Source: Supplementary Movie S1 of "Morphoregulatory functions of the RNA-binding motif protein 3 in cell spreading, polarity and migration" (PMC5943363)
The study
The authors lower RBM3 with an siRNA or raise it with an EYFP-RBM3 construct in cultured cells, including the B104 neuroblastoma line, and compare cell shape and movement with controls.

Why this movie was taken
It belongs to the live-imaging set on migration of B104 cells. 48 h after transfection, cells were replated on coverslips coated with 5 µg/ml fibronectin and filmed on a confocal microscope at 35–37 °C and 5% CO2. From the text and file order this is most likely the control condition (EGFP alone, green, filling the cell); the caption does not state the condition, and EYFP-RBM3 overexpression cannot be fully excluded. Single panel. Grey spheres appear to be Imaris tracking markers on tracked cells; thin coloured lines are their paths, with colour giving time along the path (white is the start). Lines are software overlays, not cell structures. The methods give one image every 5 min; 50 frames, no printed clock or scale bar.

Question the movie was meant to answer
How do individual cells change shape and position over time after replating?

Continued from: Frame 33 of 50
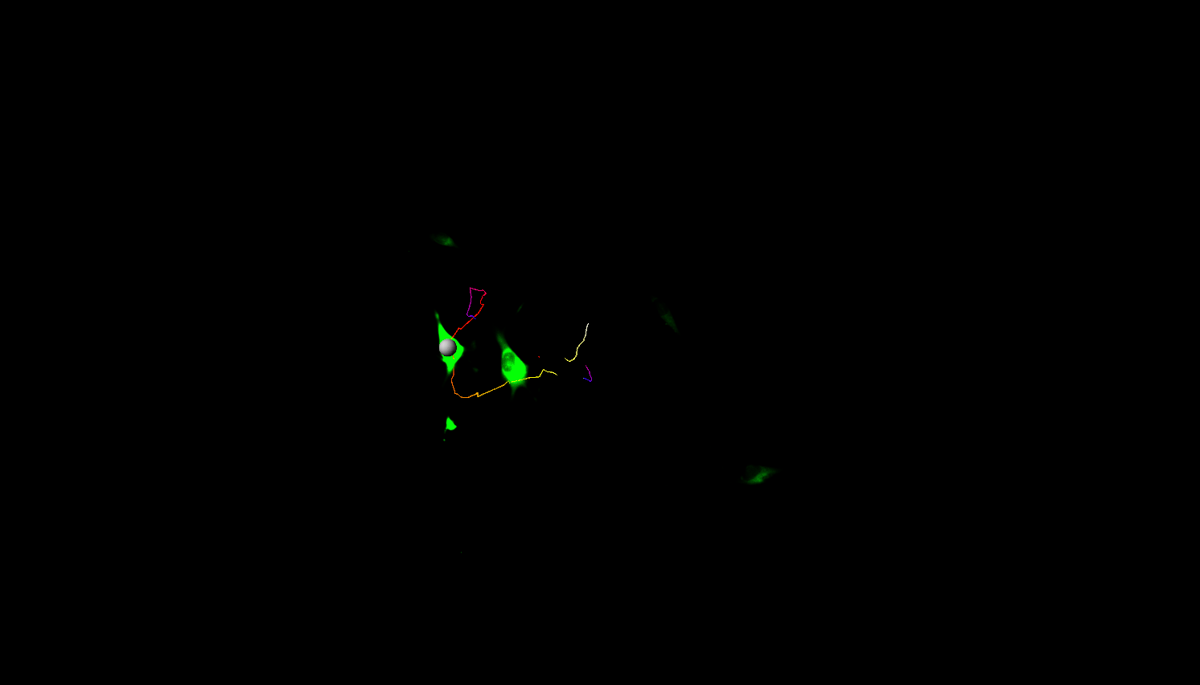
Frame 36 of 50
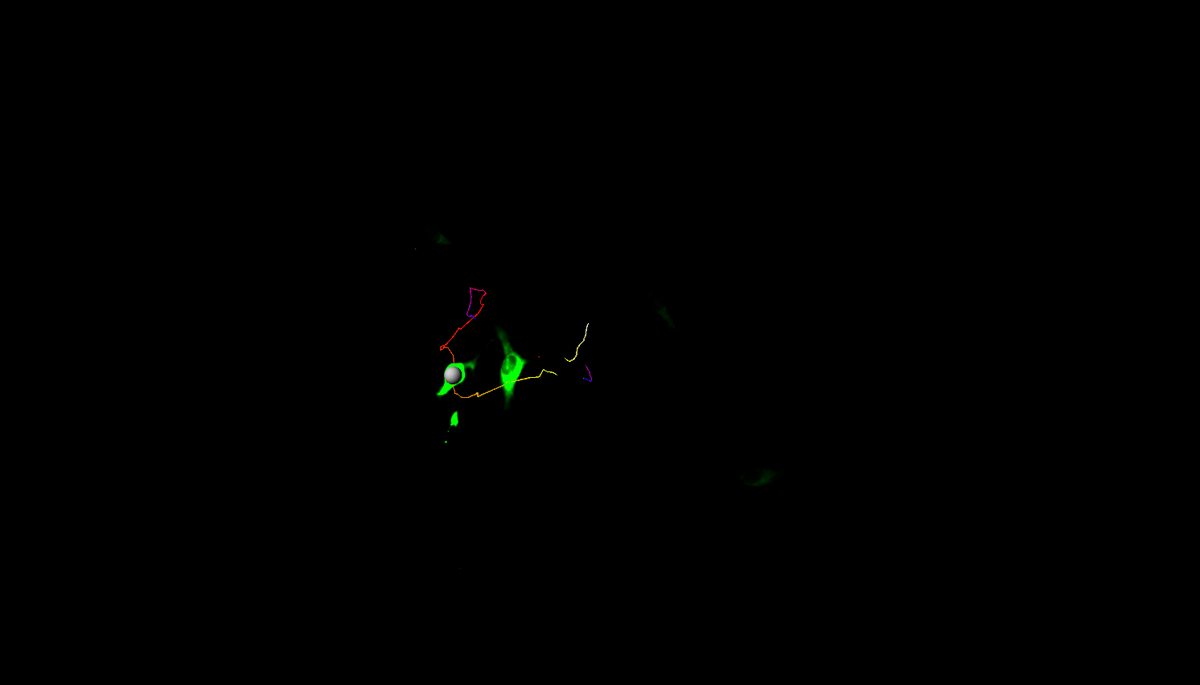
The upper cell releases the backward extension, which turns out to have been its new rear. This process shortens over five minutes and is gone by frame 35, leaving a smooth back edge as the body moves steadily toward the small body. The opposite end recovers: its single point grows a thin, knobbed process, splays, then thickens into a blunt lobe. Probably fresh adhesions hold this end while myosin pulls the body and cytoplasm into it. The corner facing its neighbour becomes a thin, forked side process. Its tip reaches the second cell's long process at frames 35-36, a first touch by a fine extension that does not yet steer the body.

The second cell stretches in place. Its thicker end and the opposite end both lengthen, its spikes giving way to one main tapered process, while the thinner thread beside the thick one begins to withdraw. The body and nucleus narrow, consistent with balanced pulling.

The small body edges away from its speck, which hardly moves, and the beads between them spread out. This supports a stretched, anchored tether rather than a free fragment.

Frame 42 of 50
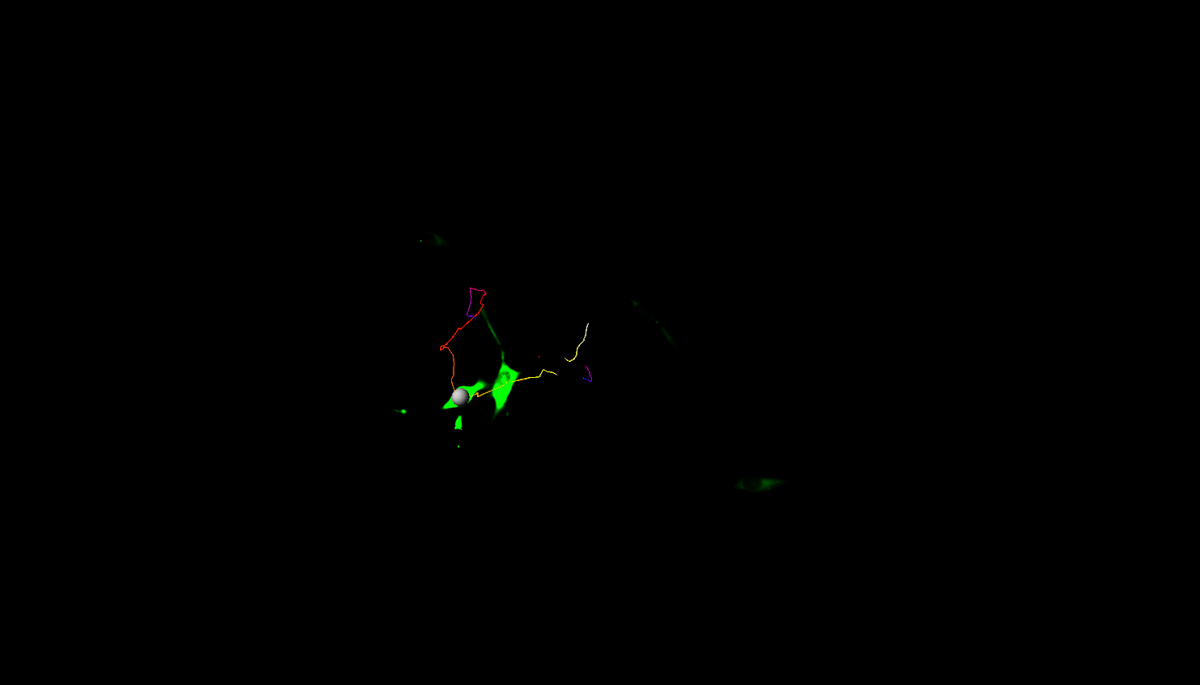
The upper cell turns again, while the second cell breaks its balanced stretch and begins to move. The upper cell's leading lobe fans out once more at frame 37, then runs outward as a thin process whose knobbed tip holds its place while the body tapers away from it: the old front becomes a trailing tail. Only the tip shows here, as a tailed spot beyond the cell; the thread joining it appears in the brighter rendering (Movie S2). The side process that touched the neighbour stays close as a thread, then shortens from a knob-tipped stalk to a stub by frame 40. Contact-induced collapse could explain this, but so could weak adhesion. A faint fan beside it, aimed more directly at the neighbour, fills into a broad arm by frame 42 and the body edges that way. New actin-driven protrusion probably replaced the failed process.

The second cell's body and nucleus move steadily away from its long process, which stretches, briefly carries a bead, and thins into a trailing tail with a splayed tip still in place. The opposite end fills, then tapers, so traction probably now favours that side.

The upper cell comes down against the small body by frames 40-41 and leaves it again without engulfing it. The body's speck swings sideways as the beads disappear, weakening my anchored-tether reading.

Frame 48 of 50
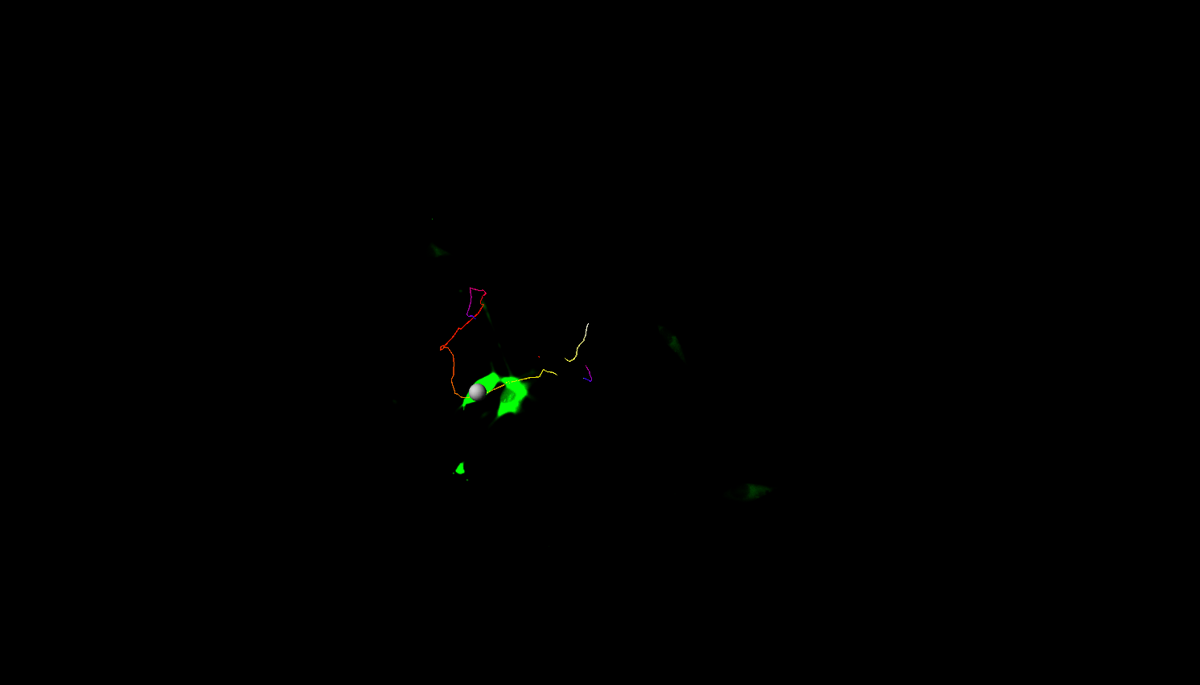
The upper cell's new arm proves to be a working front, carrying it into broad contact with the second cell. The arm reaches its neighbour by frame 43; the body then advances more slowly, and the two stay closely apposed. By frame 48 the join has narrowed to one corner, with a thin spike beside it. In neural crest cells, contact triggers cell-matrix adhesions to disassemble where the cells meet (PMC5988567), and something similar could explain the slowing, but neither cell clearly recoils. A soluble filler cannot distinguish adhesion from overlap. Behind it, the upper cell sheds its trailing tail: the tailed spot breaks up after frame 43 and its tip dims but stays where it had gripped. In Movie S2 the connecting thread parts between frames 43 and 45, so release here is by tearing, leaving membrane on the coat.

The second cell's long tail thins until it looks broken, although Movie S2 shows it continuous, and its far tip stays in place, so that tip probably still grips fibronectin. Its body widens and shifts slightly away from the upper cell, with small irregular projections on its free side.

The small body travels away from both cells, fastest after frame 43, with a speck ahead that it gradually approaches. Faint processes of both cells come close to it in Movie S2 (frames 45-47), so active crawling, pushing and drift all remain possible.

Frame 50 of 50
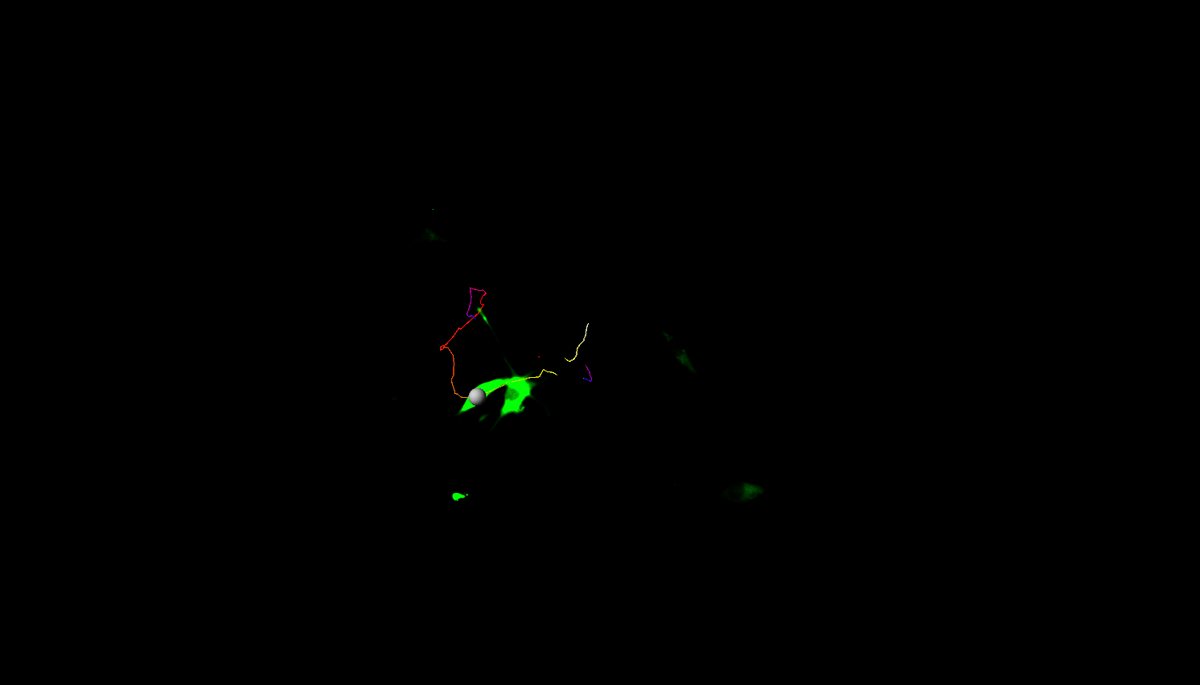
The upper cell consolidates its contact with the second cell. The spike beside the narrow join disappears, and the join broadens as the body draws into a long arc, its opposite end still extended. The body does not follow, so the cell is probably stretched between its neighbour and fibronectin adhesions at its free end; neither cell recoils.

The second cell begins to lose its long tail. The splayed tip, in place since about frame 40, narrows, shifts toward the body and rounds into a bright bead, while a small speck stays near the old tip (clearest in Movie S2). Probably the adhesion has failed and cytoplasm is piling up in the recoiling end. Its free side forms a small hook and a longer faint process, leaving it multipolar.

The small body jumps onward, then slows with a speck at its tapered end. Because the speck now moves with it, the specks look less like fixed anchors, and passive drift remains possible.

Over about four hours, the upper cell covers roughly ten starting cell diameters of path for a net shift of little more than three, through repeated reversals. The second cell ends nearly as far from its start, by fewer changes of direction and with much reshaping along the way.

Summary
Replated B104 cells grip fibronectin, extend competing protrusions, and move when one adhesive end outlasts the others. In other cells this works through integrins, actin polymerisation and myosin II contraction; this film shows only outlines. The labelled cells start compact. The upper cell becomes bipolar by 30 min and stretches into a spindle by 85 min. It lurches back toward its old tail at about 120 min, completing the reversal by 130 min, and drops its far process by 140 min. It turns toward the small body by 175 min. A fine side process touches the second cell at about 170 min and withdraws by 195 min; a broad arm then makes lasting contact at about 210 min, as the cell's new tail tears off behind it. The second cell polarises by 85 min, loses its tail abruptly between 100 and 110 min, becomes multipolar, then bipolar, and later trails a long process whose tip starts to let go at the end. Dim cells also spread and move.

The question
The movie answers this partly. Cells pass from round (frame 1) to bipolar or multipolar (frames 12, 27), and shape changes come with movement. The upper cell moves in short runs separated by reversals and turns (frames 24–29, 33–36, 41–43), ending a little over three starting diameters away after a path of about ten. The second cell moves early (frames 12–27), then more slowly while reshaping, ending nearly three diameters away. Rear release (frames 22–23, 28, 44–45) is abrupt; front extension is usually slower. Thin processes are under-displayed here and are clearer in Movie S2, a brighter rendering of the same recording. Two well-resolved cells, early loss of one marker, focus changes, no scale bar and an unstated condition prevent population speeds or any conclusion about RBM3. A review reports that the study links RBM3 to migration with elongated protrusions (PMC13510720), so long processes alone do not identify this as control or overexpression.

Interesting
Fronts and tails swap roles. The upper cell's tail (frame 12) leads by frame 27; one branch of that front then becomes the next rear (frames 29–34), and the lobe leading at frame 36 becomes a tail by frame 42. Surviving adhesions may keep a site ready for reuse, or hold it back when the body turns. The sequence is clear, the mechanism a guess. Film paxillin with an actin reporter, then release adhesions locally.

The second cell's nucleus is dimmer than its cytoplasm (frames 36, 50), unlike the even or nuclear-rich signal expected of free EGFP. Its cytoplasm is saturated, but an unsaturated dim cell shows the same, with a nucleus less than half as bright as nearby cytoplasm (frame 18, Movie S2), and a weaker version appears in another field (Movie S4). The dimness is therefore real on the display but does not identify the construct. Z-stacks with a DNA dye and spectral separation of EGFP from EYFP would test its cause.

The small body ends farther from its start than either marked cell, about four cell diameters, and changes shape while its outline shrinks to roughly half its starting area. It is too saturated to judge a nucleus. It may be a motile cytoplasmic fragment, a small cell, or drifting dying material; confidence is low. A DNA dye, annexin V and an actin reporter would distinguish these.

